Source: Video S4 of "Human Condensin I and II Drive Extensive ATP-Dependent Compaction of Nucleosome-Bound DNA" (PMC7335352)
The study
The authors purify human condensin I and II from insect cells and test their structure and their activity on DNA, partly by imaging single DNA molecules in a flow cell (DNA curtains, TIRF microscopy). No cells are filmed.

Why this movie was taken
It pairs dye-labelled condensin with stained DNA. One lambda-DNA molecule (48,502 bp) is tethered at one end at a chromium barrier and stretched by buffer flow at 37°C, with ATP. Green: YOYO-1, DNA. Magenta: Alexa Fluor 647 on condensin. Left: narrow strip with the two-colour movie of the molecule. Right: a kymograph (position vertical, time horizontal) of the DNA channel, with the tracked condensin position drawn in magenta. Frames 5 s apart; printed clock 0 to 650 s. Scale bars: vertical 2 µm, horizontal 60 s.

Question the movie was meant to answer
Where is the labelled condensin relative to the DNA over time, and does the DNA's extent change?

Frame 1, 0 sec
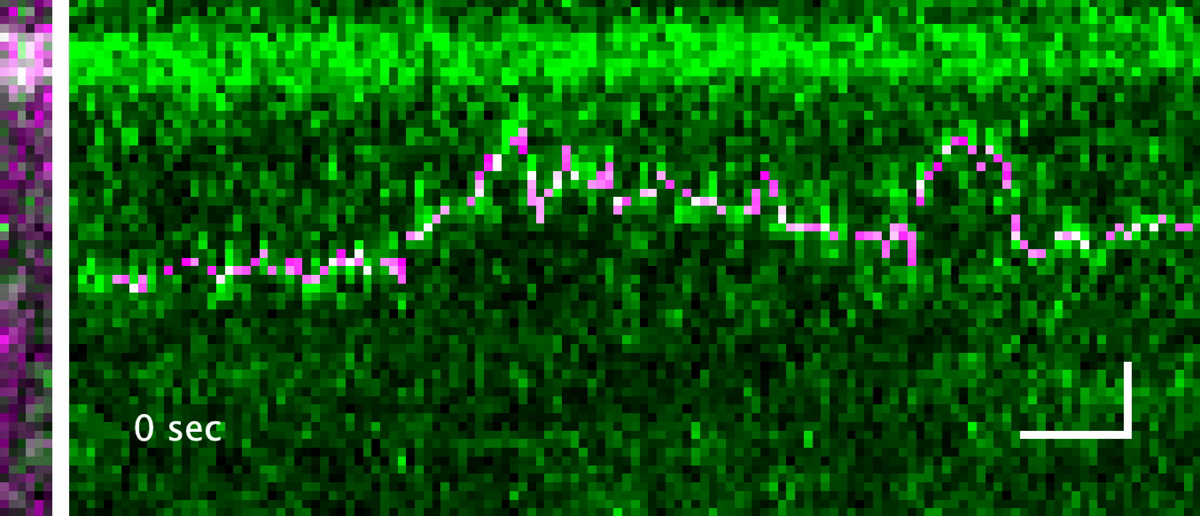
The system is one lambda-DNA molecule, anchored at one end to the chromium barrier and drawn out by buffer flow, with purified human condensin, probably condensin II, acting on it. Condensin is a ring-like ATPase: an SMC2-SMC4 pair bridged by a kleisin that carries two HEAT-repeat subunits. From other work, ATP cycles let condensin reel DNA into loops, so compaction against flow should gather DNA and pull the free end toward the barrier. YOYO-1 reports DNA and Alexa 647 reports condensin, so the test is whether the enzyme sits where DNA gathers and travels with it as the DNA shortens.

At 0 s condensin cannot yet be placed: the live strip shows strong overlap of both dyes at the barrier but no clear isolated spot downstream, and the drawn condensin track begins only at about 25 s, roughly 6 µm from the barrier. The kymograph shows patchy, locally stronger YOYO-1 signal at that level even before the track starts. That fits a small DNA cluster or the coiled free end; the faint DNA beyond does not settle which.

The kymograph already displays the whole record: a fairly steady start, then approach toward the barrier, partial retreat, and a second approach and return. This suggests reversible compaction, though DNA slippage or fluctuation under flow could contribute.

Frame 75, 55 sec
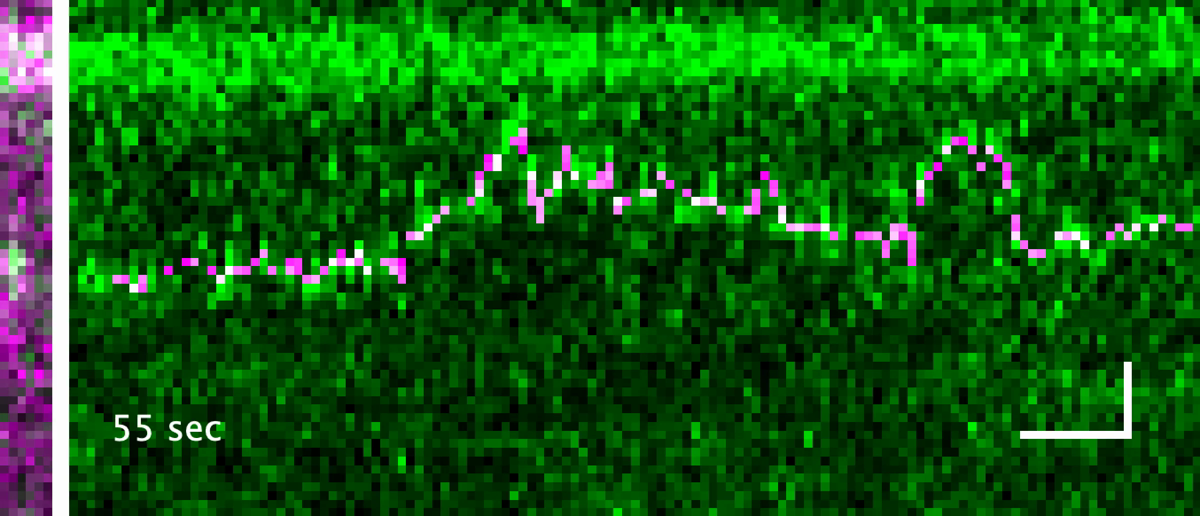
Condensin appears to hold its place on the DNA without yet shortening it. A compact YOYO-1 spot emerges within the first 10 s, just under 6 µm from the barrier, with Alexa 647 signal at the same place at 10 s. The pair then comes and goes, visible at 45 s and clear again at 55 s. The kymograph track, which starts at about 25 s, stays at this level within a few tenths of a micrometre. That is within noise, so there is no net movement toward the barrier.

The co-located signal favours condensin sitting on locally concentrated DNA, either a small loop or cluster or the coiled free end. The dropouts probably reflect the tether fluctuating in and out of the thin TIRF layer plus weak signal, not repeated unbinding, since the spot returns at the same place. YOYO-1 is the steadier of the two this early, so condensin's presence throughout is likely but not shown in every frame.

The enzyme may be bound but idle, or cycling ATP without net gain against flow; position alone cannot separate these.

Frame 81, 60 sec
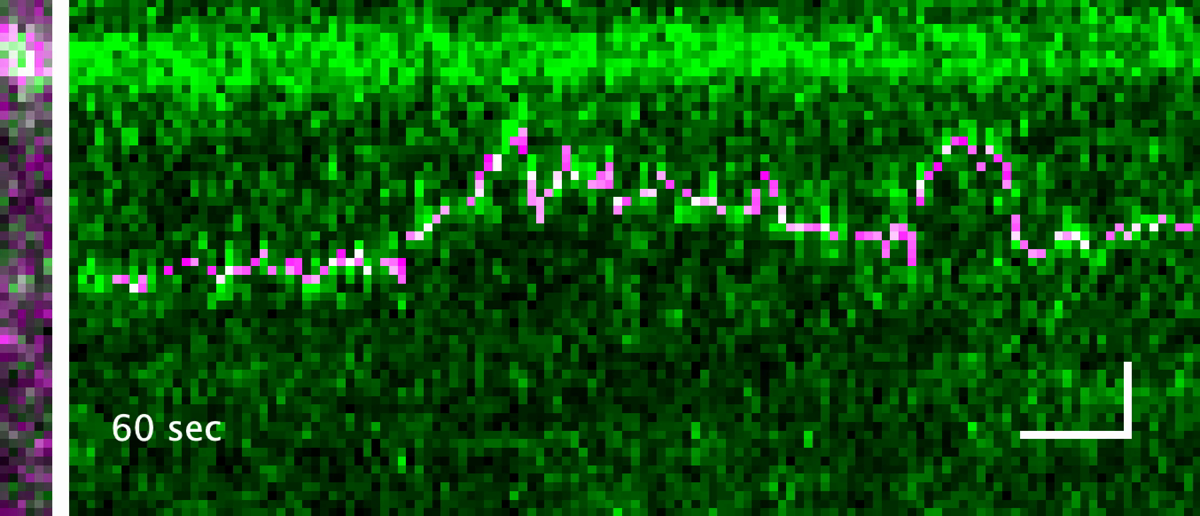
Condensin and its DNA cluster show no resolvable step over these 5 s. The joint YOYO-1 and Alexa 647 spot is fainter but still detectable, a little under 6 µm from the barrier. Any shift is one or two pixels (a few tenths of a micrometre), if anything away from the barrier, so the DNA has not measurably shortened.

The fading does not show condensin leaving. Alexa 647 signal also falls along much of the strip in this frame, and the kymograph track continues near the same level until roughly 180 s. Blinking, weak signal or the tether moving out of the thin illuminated layer are likelier.

Holding position against flow fits an enzyme firmly bound to DNA, perhaps with a small loop already gathered, but a complex riding on the coiled free end would look the same. A lasting pull toward the barrier would show shortening.

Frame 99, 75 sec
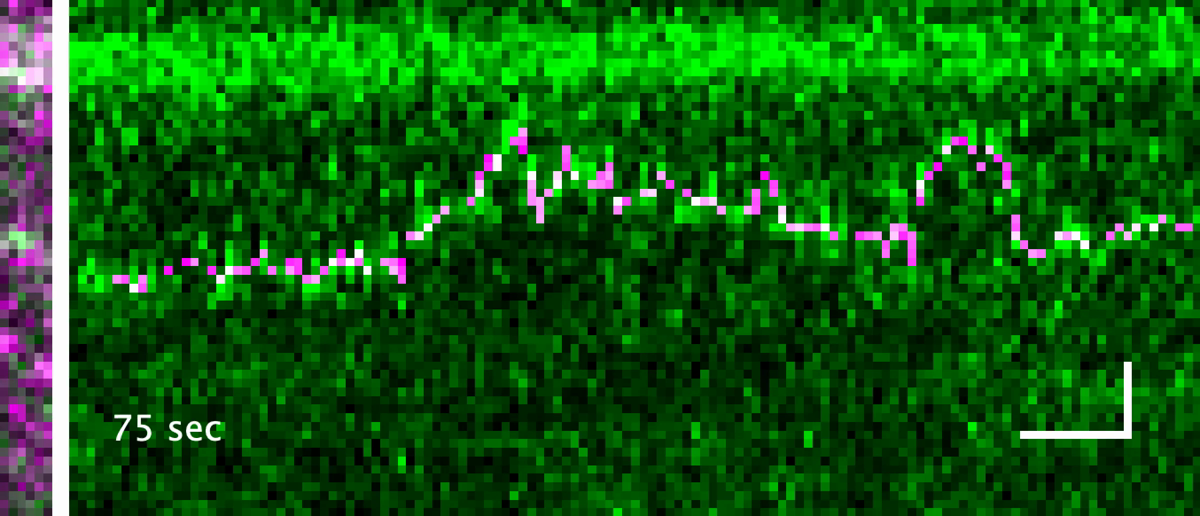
The DNA cluster makes a brief excursion toward the barrier, but the DNA does not stay shortened. The YOYO-1-rich spot drifts barrier-ward from 60 to 70 s, then at 75 s lies roughly 1 µm closer than at 60 s, about 5 µm from the barrier. The kymograph has a matching bright DNA patch at this time, then returns to the earlier level within about 5 s.

Condensin's part in this is unclear. The 75 s spot is mostly YOYO-1, with Alexa 647 signal mainly just downstream of it, and the drawn track appears to skip this moment. So co-movement cannot be claimed here, though neither can unbinding, as Alexa 647 is noisy along the whole strip.

A short-lived recoil of the flow-stretched tether is the likeliest cause. A small loop gathered by condensin and quickly lost to slippage would look similar, and noise could have shifted the apparent spot.

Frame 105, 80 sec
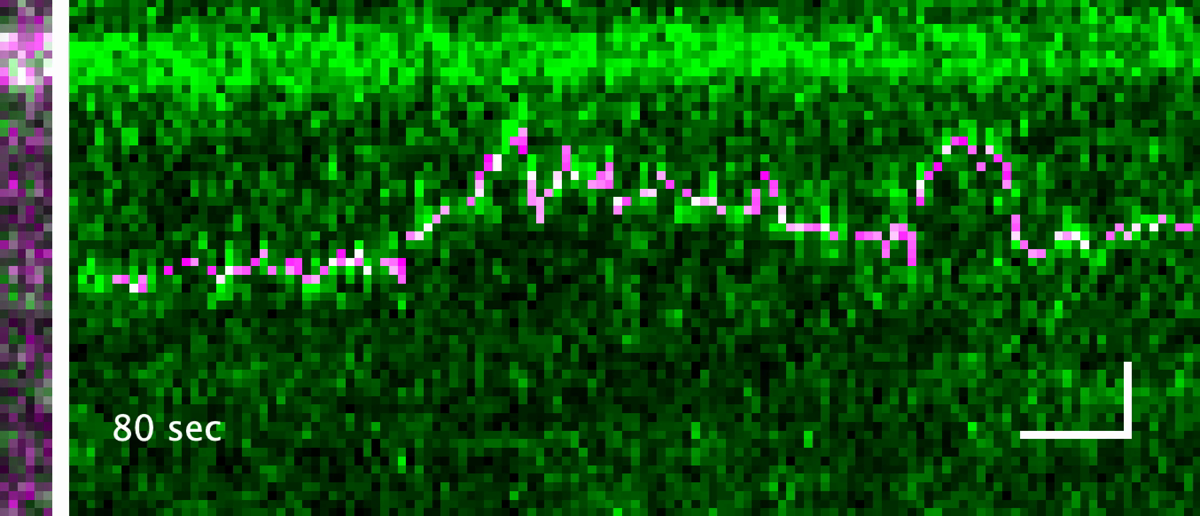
The tethered DNA shows no lasting compaction: the YOYO-1-rich spot seen closer to the barrier at 75 s is gone, and no equally compact spot replaces it. In the kymograph the condensin track at 80 s is back near its earlier level, a little under 6 µm from the barrier. The live strip shows only weak Alexa 647 patches around there and faint YOYO-1 pixels slightly downstream, too close to noise to place the DNA cluster.

The 75 s excursion is therefore better read as a one-frame fluctuation than as a shortening step. Thermal recoil of the tether or chance noise explains it most simply; a small loop that slipped out within 5 s remains possible but unsupported.

Alexa 647 signal is dimmer along most of the strip beyond the barrier, so lower background or illumination is likelier than condensin unloading. Condensin probably stays bound, without measurable net reeling against flow.

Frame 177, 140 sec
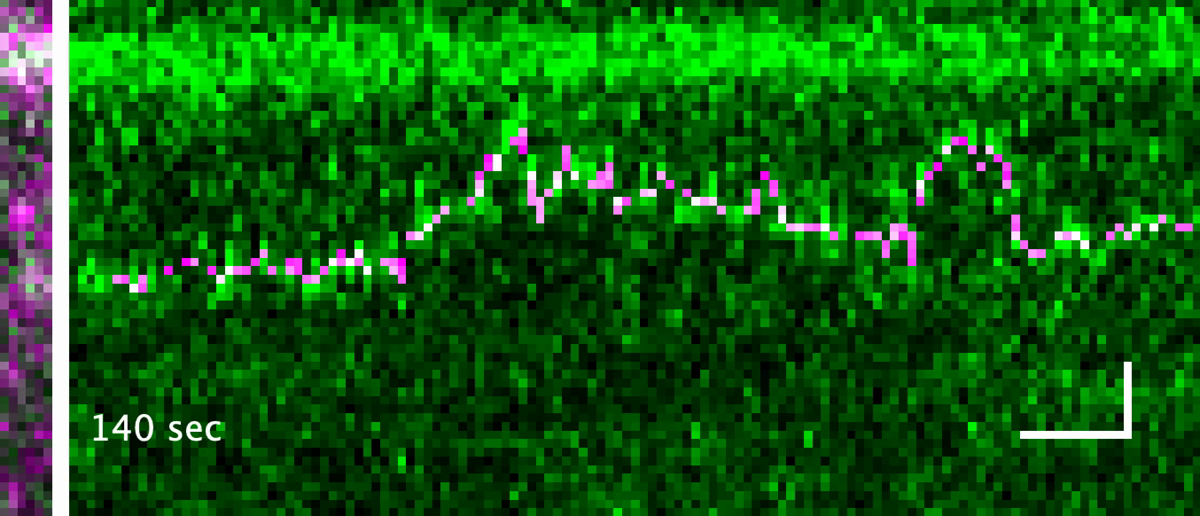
Condensin and its DNA cluster hold station through this minute, so the tether has not shortened. At 90 s a compact spot carrying both YOYO-1 and Alexa 647 stands out again, slightly under 6 µm from the barrier. It is weaker at 110 s, hard to tell from background at 120 s, and diffuse but present at the same level at 140 s. The kymograph track stays level within a few tenths of a micrometre.

This repeated return to one position strengthens the case that condensin stays attached to a lasting DNA cluster, or to the coiled free end, and that the dropouts are mostly visibility rather than unbinding. It also supports reading the 75 s excursion as transient.

New at 140 s is an Alexa 647 patch roughly 1.7 µm nearer the barrier, without matching YOYO-1. It could be a second condensin touching the DNA, unbound or surface-stuck protein, or noise; one frame cannot show binding. The tracked complex is probably not reeling in DNA productively yet, whether it is idle or slipping against flow.

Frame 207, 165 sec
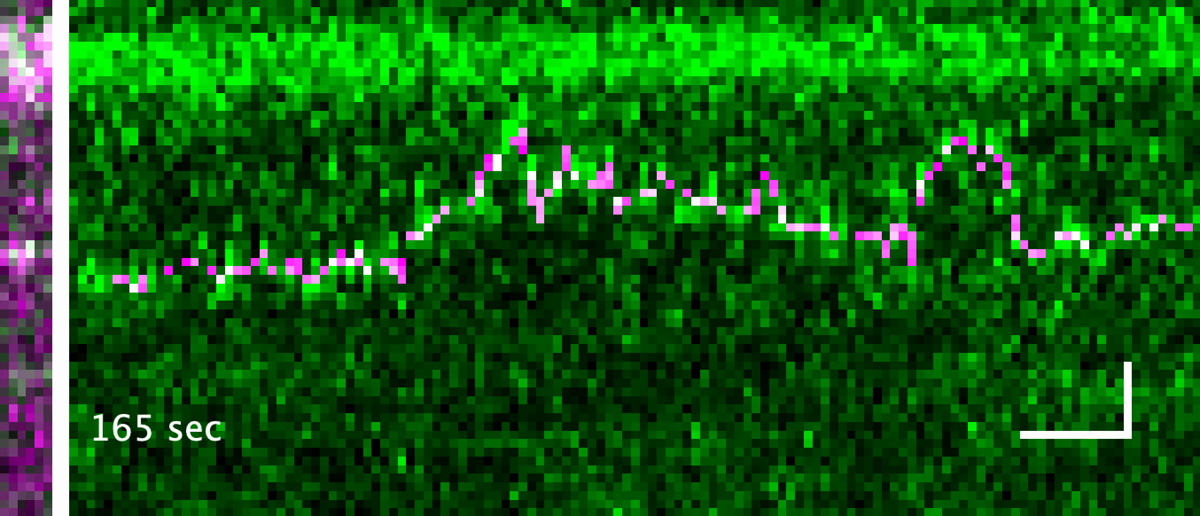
Condensin stays with its DNA cluster through this interval, and the tether has still not clearly shortened. A compact spot carrying both YOYO-1 and Alexa 647 stands out at 150 s, is lost at 155 s, and returns at 160 and 165 s. Its reappearance at nearly the same place again argues for stable attachment with intermittent visibility.

At 165 s the spot lies about 5.5 µm from the barrier, a few tenths of a micrometre closer than at 140 s. That could be slight DNA gathering, but it is no larger than the earlier jitter, and the kymograph track drops back near 190 s before its sustained approach begins. Small gains being lost to slippage against flow, or plain thermal motion of the tether, would both look like this.

The separate Alexa 647 patch seen nearer the barrier at 140 s was gone by 145 s, so it was probably noise or a passing molecule, not a second stably bound condensin.

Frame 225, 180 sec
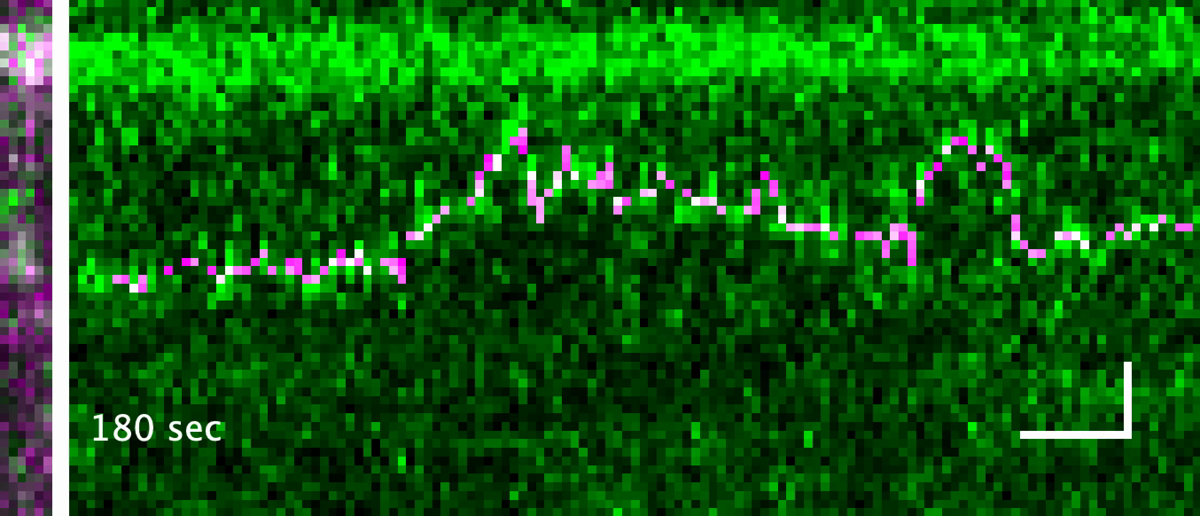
Condensin and its DNA cluster hold station, and the slight gain toward the barrier at 165 s does not last. By 170 s the compact spot carrying both YOYO-1 and Alexa 647 sits about half a micrometre farther out. At 175 and 180 s a more spread-out signal lies near the same level or slightly closer. A swing out and partly back within 10 s is no larger than the earlier jitter, so it fits thermal motion of the flow-stretched tether better than DNA being gathered and then lost.

Alexa 647 stays clearly above background at the cluster at 170 and 175 s and is weaker but still present at 180 s, when the site is mainly diffuse YOYO-1. Condensin therefore very probably remains bound.

The lasting approach drawn in the kymograph starts only after about 190 s. Condensin has therefore probably been bound for some three minutes without lasting net compaction, though idling and slipping against flow still look alike.

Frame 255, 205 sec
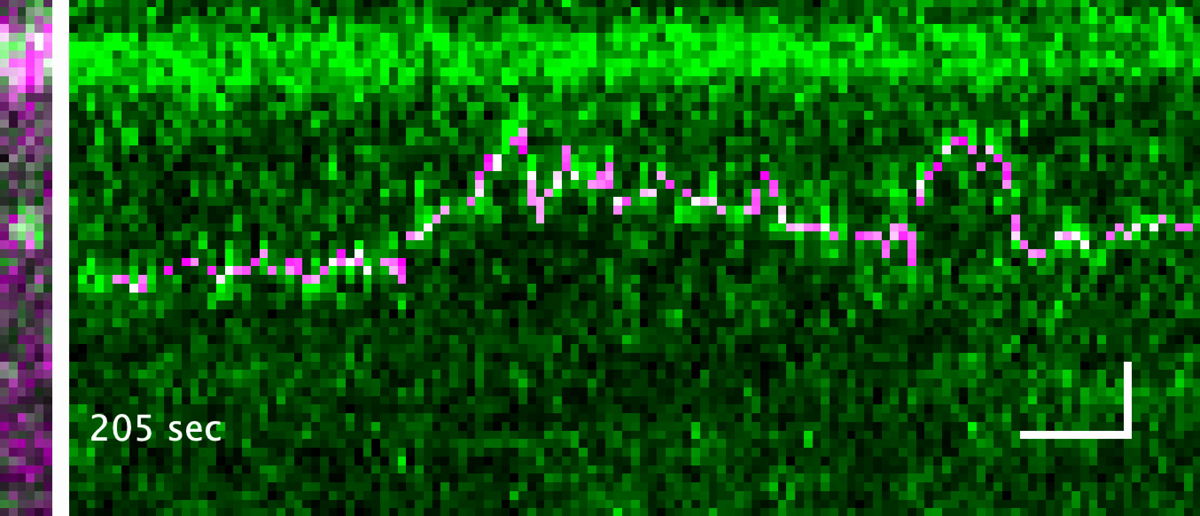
Condensin and its DNA cluster now make the first lasting move toward the barrier. At 190 s the signal is diffuse near its old level, almost 6 µm out. By 195 s a compact spot carrying both YOYO-1 and Alexa 647 lies about 1 µm closer, and it stays at nearly that level at 200 and 205 s. Holding for three frames separates this from the 75 s excursion, and the drawn track makes the same step.

The co-movement fits condensin gathering DNA against flow. One micrometre is roughly 3 kb of fully stretched DNA, probably more at low tension. Gathering that within 5 s means at least 600 bp/s, about the loop extrusion speed reported for yeast condensin and within the range for human cohesin in other work (0.6 and 0.5-1 kb/s, PMC10132971). Capture of a distant DNA segment, or a change in flow or surface sticking, could also produce one abrupt step. YOYO-1 brightness is too noisy to show that the cluster gained DNA.

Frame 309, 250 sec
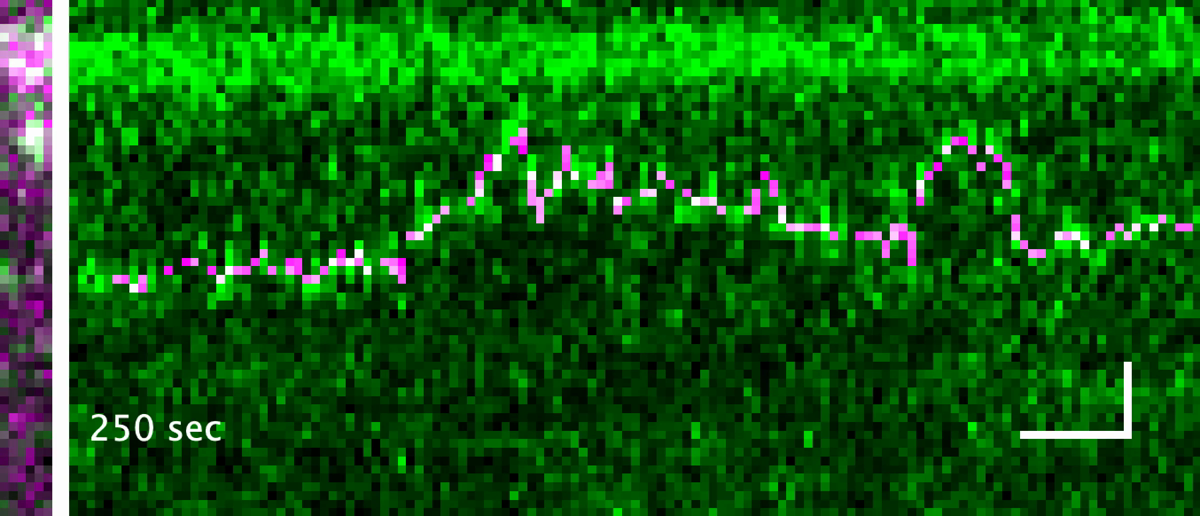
Condensin and the DNA cluster now travel together toward the barrier in a sustained run, the strongest sign of compaction so far. The joint YOYO-1 and Alexa 647 spot goes from about 4.8 µm out at 205 s to about 2.4 µm at 250 s. It creeps until 220 s, then moves faster, covering over 1 µm between 235 and 250 s despite being hard to see at 240 s. No comparable DNA spot stays behind, so condensin is probably not sliding alone along a still-extended tether.

This progressive movement weakens a single capture or sticking event and favours ATP-driven reeling, though a slow drop in flow could mimic it. At full stretch, 2.4 µm is about 7 kb, or 160 bp/s, a minimum because the DNA is less than fully extended. The late speed-up may reflect falling drag as the tether shortens. Once the glow of the nearby barrier DNA is allowed for, the cluster's YOYO-1 at 250 s is no brighter than at 205 s, so brightness does not show gathered DNA.

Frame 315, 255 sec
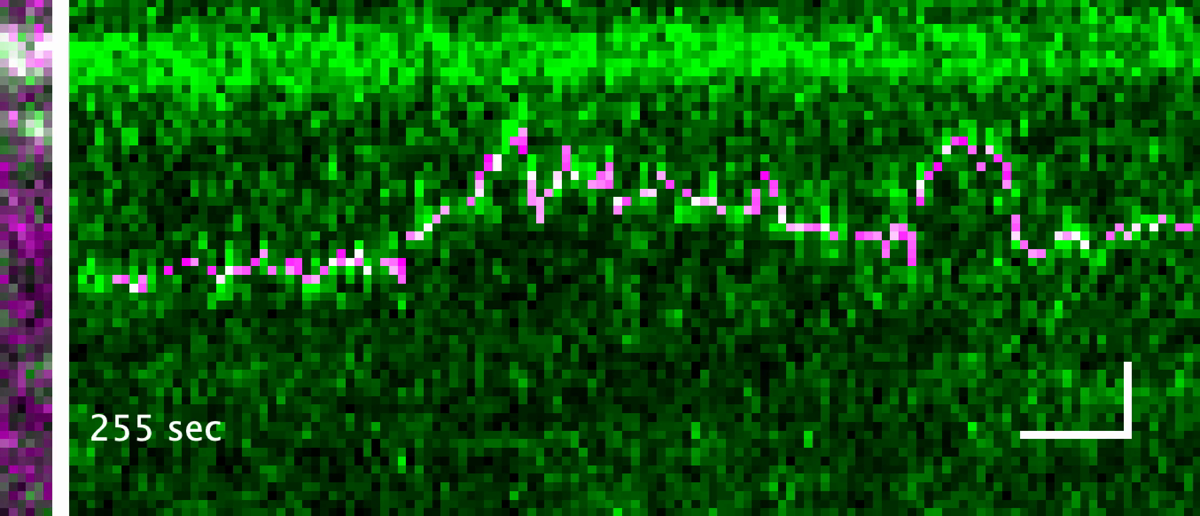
Condensin and its DNA cluster are still together and still edging toward the barrier at their closest approach so far. The spot, carrying both YOYO-1 and Alexa 647, lies a little over 2 µm out, 0.2-0.3 µm nearer than at 250 s. The previous 15 s brought about 0.4 µm in each 5 s, so this shift is compatible with continued reeling as well as with slowing, and one interval cannot separate them. The drawn track peaks about here before turning back.

The cluster is slightly dimmer in YOYO-1 and about half as bright in Alexa 647 as at 250 s. The DNA part is within the usual fluctuation, and one dimmer frame does not show condensin leaving. Position remains the better measure of compaction.

The DNA gathered since 190 s is still held, with no comparable cluster left downstream. If condensin is slowing, it could be nearing a force limit, as other work finds condensin loops stop growing near 0.5 pN (PMC10132971), or running short of slack DNA.

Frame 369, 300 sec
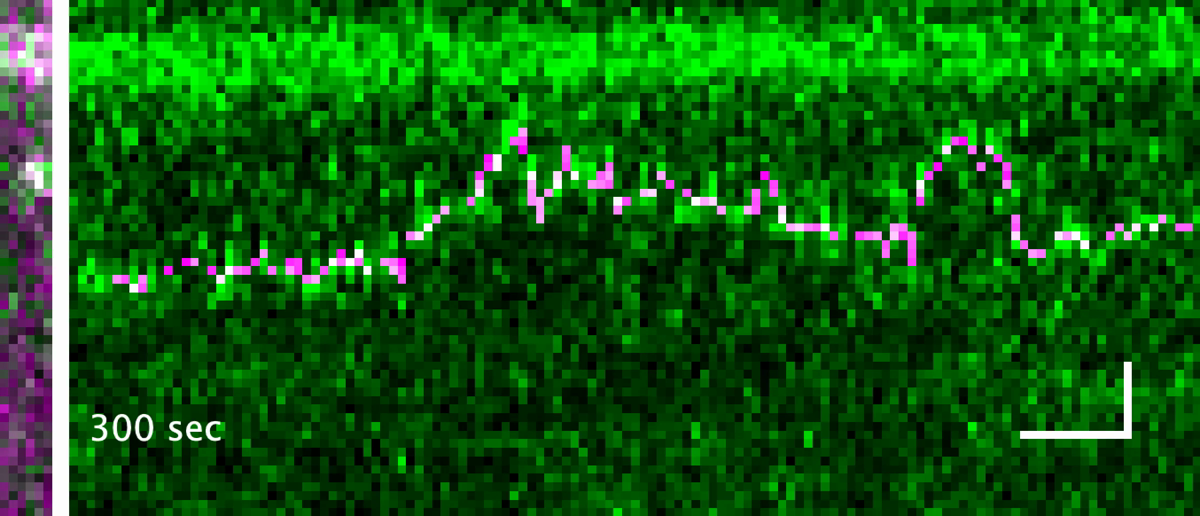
Condensin stays with its DNA cluster but loses part of the compaction in an abrupt slip. The cluster gains a little more ground, to just under 2 µm from the barrier at 260 s, yet it is over 3 µm out at 265 s and, as a fainter, more diffuse signal, over 4 µm out at 270 s. The drawn track makes the same drop, so about 2 µm of shortening, gained over roughly 45 s, is lost within 10 s. By 275 s the cluster has sprung back to about 3.4 µm, where it stays within jitter. At 300 s it is compact and carries both YOYO-1 and Alexa 647.

The DNA was still moving toward the barrier until the slip, so the run ended by release and not after a resolved stall. Fast loss with condensin still attached suits a loop partly slipping out under flow drag, through a weakened grip rather than full dissociation. Spontaneous reversal has also been reported for Xenopus condensin I (cited in PMC5709735). The quick recovery could be re-reeling or elastic rebound, and a flow fluctuation remains possible. Over 2 µm of the original shortening survives, so release was only partial.

